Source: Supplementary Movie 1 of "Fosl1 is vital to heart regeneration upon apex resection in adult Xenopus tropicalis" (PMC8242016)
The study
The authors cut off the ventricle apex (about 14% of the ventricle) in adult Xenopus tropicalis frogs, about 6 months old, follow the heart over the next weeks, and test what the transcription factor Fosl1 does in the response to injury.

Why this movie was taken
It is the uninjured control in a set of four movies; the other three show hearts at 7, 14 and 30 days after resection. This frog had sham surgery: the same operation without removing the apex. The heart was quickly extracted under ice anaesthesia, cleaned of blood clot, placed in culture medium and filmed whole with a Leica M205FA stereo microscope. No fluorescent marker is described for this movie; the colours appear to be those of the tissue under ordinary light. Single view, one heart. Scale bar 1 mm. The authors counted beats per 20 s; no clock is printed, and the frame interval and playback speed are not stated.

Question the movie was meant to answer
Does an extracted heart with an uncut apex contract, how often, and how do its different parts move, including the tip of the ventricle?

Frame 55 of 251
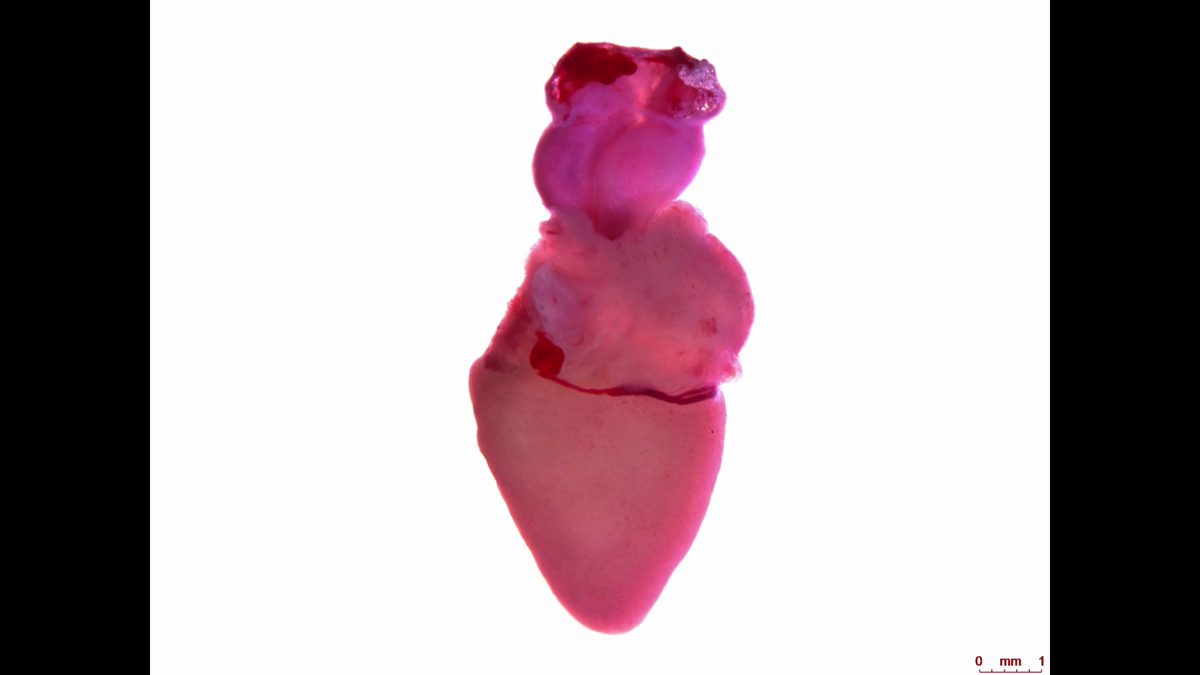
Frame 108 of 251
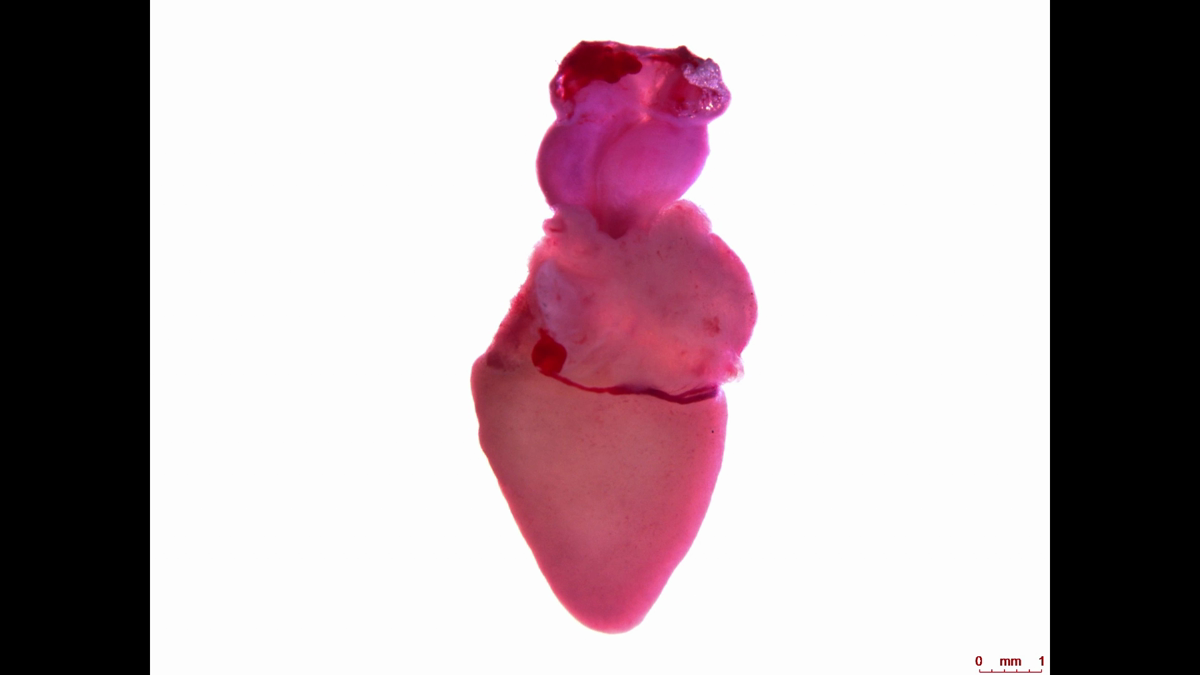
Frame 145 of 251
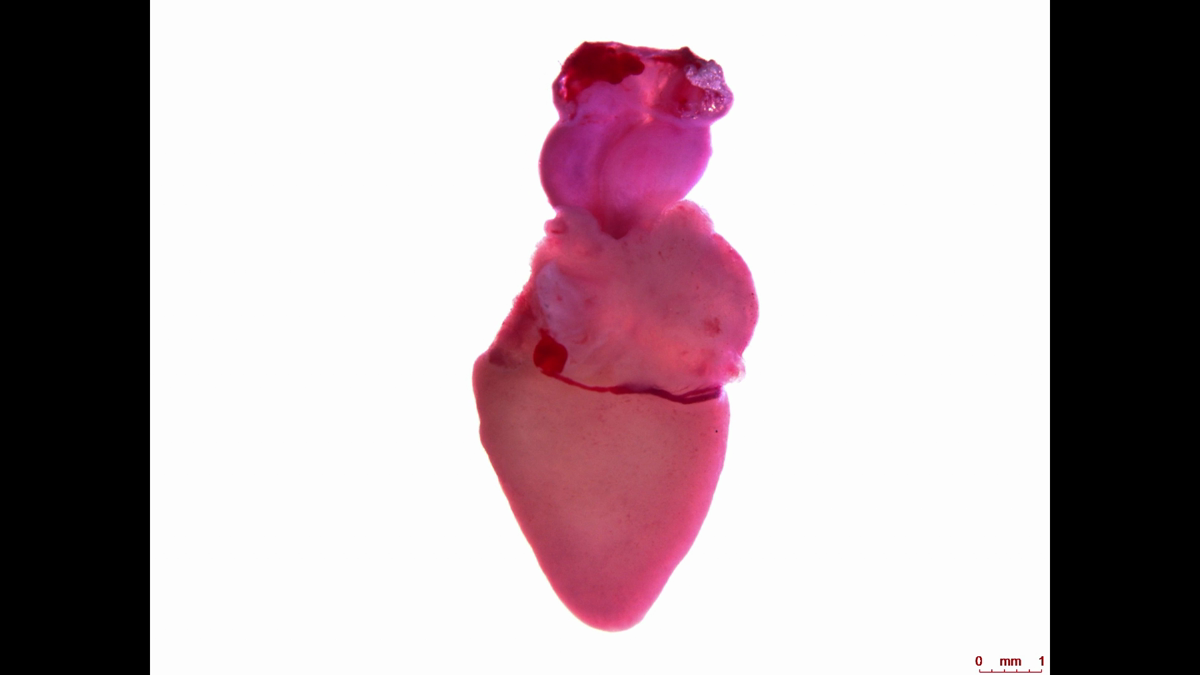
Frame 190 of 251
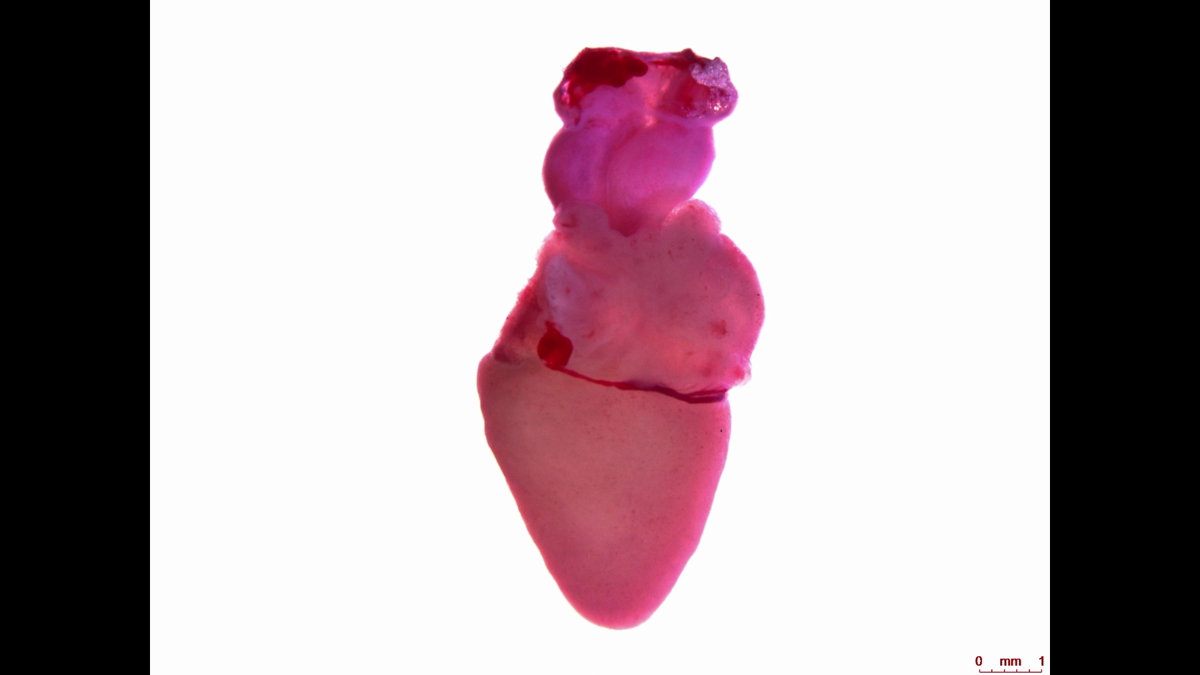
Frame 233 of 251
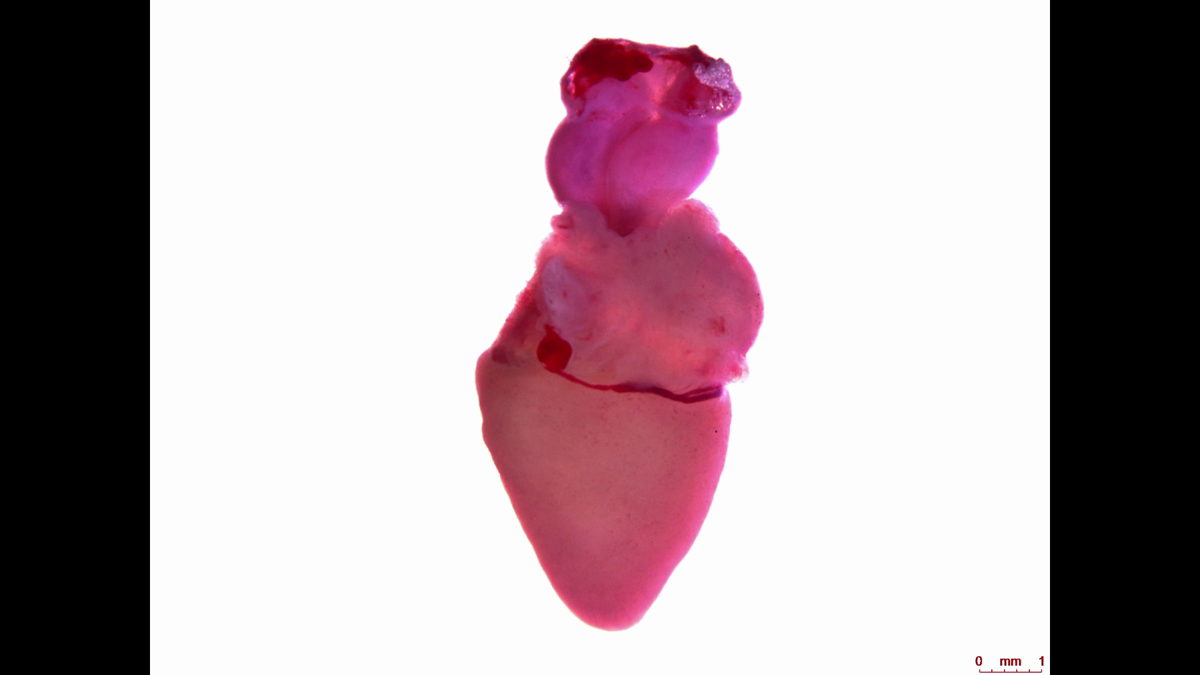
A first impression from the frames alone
The apex swings one way with the pull, then crosses past rest the other way in a second phase. Seen: near peak pull (frames 43, 79, 115, 151, 186, 222) the apex lies to one side by about 0.2 mm. In later-phase frames (65, 86, 193, 229) it lies past rest on the other side by about 0.1 mm, while the clot side of the groove is high. It returns before the arterial end has recovered. Inference: a heart lying in medium and touching a dish should be well damped, so simple inertial overshoot is not an obvious cause. A second, later force is worth testing: the other atrium activating or relaxing later, muscle around the atrioventricular ring, or weak delayed ventricular tension. Uneven atrial release could also do it.

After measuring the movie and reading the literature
Loose frog heart sways both ways each beat
In one cut-out frog heart lying loose in a dish, the tip goes one way as the atrium squeezes and then, after the visible atrium has relaxed, crosses to the other side, mostly because the whole body of the heart shifts sideways; what pushes it is not known.

In this one sham heart the two-sided movement occurs in 14 of 14 beats. What causes it cannot be decided: the tests that would separate passive from active force (an arrested heart, a silenced ventricle, electrical or high-speed records) cannot be made from the movie, and no second uninjured heart was filmed for us to check.

What is seen: the tip goes 12 px (0.19 mm) to screen left, then crosses rest to about 7 px (0.11 mm) on the right a third of a cycle later. The named frames fall in those phases. During the first phase the visible atrium shrinks by about 5.7% and the ventricle turns 4.4 degrees. At the reversal that turn has gone, to within 1 degree in 14/14 beats. Ventricle, visible atrium and arterial base all lie to the right of rest, while the arterial end lies slightly left, again in 14/14. Between 51% and 82% of the tip's reverse excursion is shared with the mid ventricle. So this is mostly a sideways shift of the heart's body, not a swing of the apex. The claim that the tip recovers before the arterial end is not supported.

What is still out of place at the reversal: the left groove-to-arterial span is short, the right atrial span long, the groove tilted and the arterial end turned, each in 14/14 beats. The most economical reading is slow, uneven recovery of an unattached heart that then slides against dish and fluid.

Results against that reading: the visible atrial wall is already back to rest on both sides at the reversal, its left-right lag being only 0.065 cycle, so the atrium seen here is not the late part. The ventricular outline narrows by 0.7% late and its face is 3% larger at reversal, which leaves weak ventricular tension open, although interior texture shows no overall shortening or shear then. Results against rivals: a lightly damped rebound should swing back by about 4 px, yet the tip stops at rest (mean 0.0 px), assuming a linear oscillator; rigid rotation about a contact is nearly absent.

Other movies: 0 of 3 show it, one negative and two untestable. The paper counts beats and inspects by eye; Figs 1 and 8 and Supplementary Figs 2 and 3 do not plot the motion. The nearest opened paper, PMC7677892, ties loss of the pericardium to larger apex motion and cites swinging hearts in patients. Left as new is only this measured path in one loose frog heart.

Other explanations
(1) Late active shortening at the AV ring, bulbar side or hidden atrium, about 20%. For: left span short and groove tilted in 14/14 beats with visible atrial area normal. Against: the span is already short at phase 0 and deepest at 0.115, so there is no clear second onset; no electrical record.
(2) Weak delayed ventricular tension, about 20%. For: outline narrows 0.7% below rest at phase 0.40, outline fit shows 1.3% shear, and ventricular face area is +3.0% at reversal in 14/14; a ventricle tensing without ejecting can bulge outward (model, PMC7677892). Against: interior texture shows no shear (-0.3%) and no overall long-axis shortening at reversal (+0.9%), though the base half is -1.2%; stretch begins with the atrial squeeze, as filling would.
(3) Inertial overshoot, about 10%. Against: a linear free swing with ratio 7.1/12.2 should return by about -4 px, but the post-reversal minimum averages 0.0 px (range -0.3 to +0.4, 14/14). This assumes a linear oscillator. Heavy damping is not shown either.
(4) Dish contact, roll, stick-slip or other outside force, about 8%. Rigid rotation is excluded as the main term (under 1 deg in 14/14); edge and interior shifts agree, against roll. A slow rightward creep of about 13 px at the atrium shows that the heart does slide.
(5) Tracking or playback artefact, about 2%: parts move in opposite directions and background is constant.

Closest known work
Nearest opened: PMC7677892 (passages), a human four-chamber simulation. Same: a heart without its pericardium is less restrained and its apex moves more; it cites patients without pericardium who show hyper-mobility and 'swinging motion'. Differs: ventricular systole in a human model, no frog, no two-sided apex path after atrial systole. PMC10309669 (opened): 1850 essay on the exposed frog heart; apex drawn to base in systole, no sideways sway. PMC9926761 and PMC5727962 (passages): X. tropicalis echocardiography and apex resection; no apex path in passages read. PMC8242016 (source, opened): rate and appearance only. Left as new: only the measured two-sided path and shared sideways shift in this one isolated frog heart. Searches matched titles and abstracts only.

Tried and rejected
Uneven release of the visible atrium as the whole cause: lag 0.065 cycle, but both halves are at rest by reversal. Ventricular contraction as driver: outline fit suggests narrowing and shear, interior texture does not; unresolved, kept as a rival. Bulb widening as a sign of ejection: outline fit suggested it, direct width never exceeded rest. Fixed-row ventricular width: rejected, rows cross the moving groove. Positive control: the same interior method finds about 6.5% long-axis strain at 14 dpr and about 5-6% at 30 dpr, but these are different hearts, and at 30 dpr the sign depends on the reference image. 7 dpr alternating rhythm (periods 7.7 and 15.2 images): noticed, outside this finding.

